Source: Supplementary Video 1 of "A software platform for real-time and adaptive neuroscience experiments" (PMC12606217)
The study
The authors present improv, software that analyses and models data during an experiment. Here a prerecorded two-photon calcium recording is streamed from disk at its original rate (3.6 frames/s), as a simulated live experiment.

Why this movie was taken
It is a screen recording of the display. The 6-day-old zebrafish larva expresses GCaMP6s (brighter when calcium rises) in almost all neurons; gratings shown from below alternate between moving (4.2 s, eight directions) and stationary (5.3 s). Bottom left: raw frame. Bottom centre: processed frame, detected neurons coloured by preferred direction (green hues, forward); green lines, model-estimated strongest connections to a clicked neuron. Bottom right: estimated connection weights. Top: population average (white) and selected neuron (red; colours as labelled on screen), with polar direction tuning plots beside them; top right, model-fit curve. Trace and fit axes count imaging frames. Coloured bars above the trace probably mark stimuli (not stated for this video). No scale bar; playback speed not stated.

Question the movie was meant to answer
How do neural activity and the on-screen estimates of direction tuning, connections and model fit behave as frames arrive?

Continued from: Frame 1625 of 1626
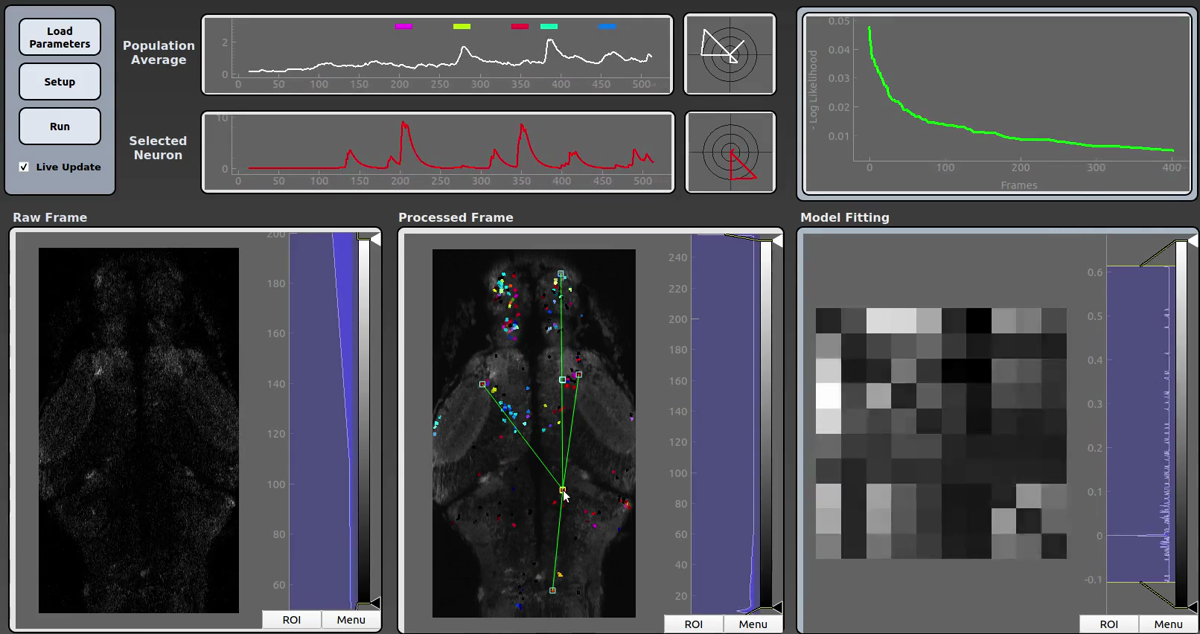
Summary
Motion falling on the larva's retina recruits pretectal, tectal and hindbrain neurons. When they spike, GCaMP6s brightens within about a second and fades over several, on top of ongoing activity. The traces cover about 512 imaging frames (142 s). For the first 54 s no stimulus is marked, yet neurons fire in staggered waves. Five motions are then marked, starting at about 54, 74, 94, 104 and 124 s. Their spacing follows a cycle of about 36 frames (10 s) with gaps, and several bursts and colour changes fall in the unmarked slots, so unmarked motions were probably also shown, perhaps from the start. The first marked motion evokes no clear population response during motion. The second and fourth, along the two forward diagonals, evoke brain-wide surges that fade before or soon after motion ends. The third and fifth evoke modest rises. Followed cells differ: one fires almost only at the second motion, while several hindbrain cells also burst outside marked motions. As detected cells accumulate, the average is redrawn and earlier peaks shrink, because later-added cells were quieter then. Estimated links span forebrain to hindbrain, probably reflecting shared drive more than direct wiring.

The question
The movie answers this partly. It clearly shows how estimates behave. Tuning is empty at frame 417, appears by 469, and is reassigned as directions are added (893, 1193, 1397); many cells took the backward-diagonal colour before the third bar began (by frame 925). Connection weights appear by frame 337 and refresh in steps. Some strong pairings persist, but the displayed set is largely replaced at frame 989, so stability is hard to judge. Model error falls from about 0.048 to 0.005, levelling off by frame 1489, and keeps falling through the surges (893, 1193). Near the fourth and fifth motions the traces probably trail the raw image by up to about 30 imaging frames (8 s). The movie does not show that the estimates are correct: only five directions are marked, once each, and neither held-out prediction nor behaviour is shown.

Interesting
1. The largest surges followed both forward-diagonal motions and included both forebrain lobes (frames 893, 1193). Forward drift, which drives swimming in larvae (PMC4436576), may recruit more of the brain, possibly through arousal or motor feedback. Confidence is low to moderate, as trial order and spontaneous waves are confounded. Repeat randomised directions with tail recording, with and without paralysis.

2. Medial midbrain cells coloured for the fourth and neighbouring fifth directions cluster on one side (frames 1193–1625). That side's raw calcium rises about 45% and 30% relative to the other at these motions, while the mirror-image second motion favours the opposite side. This suggests lateralised, broadly tuned motion input. In other recordings, direction-selective tectal and pretectal cells lie mostly opposite the stimulated eye (PMC6441171). Confidence is moderate. Stimulate each eye separately and image several depths.

3. Hindbrain cells across the midline share some bursts near imaging frames 317 and 410–420, outside marked motions, but not others (frame 1445). These bursts peak in slots where the cycle predicts motion, and cells take the backward-diagonal colour in those slots without a bar. Unmarked motion is the likelier cause, with swimming or turning drive possibly added. Confidence is moderate. Check the full stimulus log, then record motor nerves with and without motion.

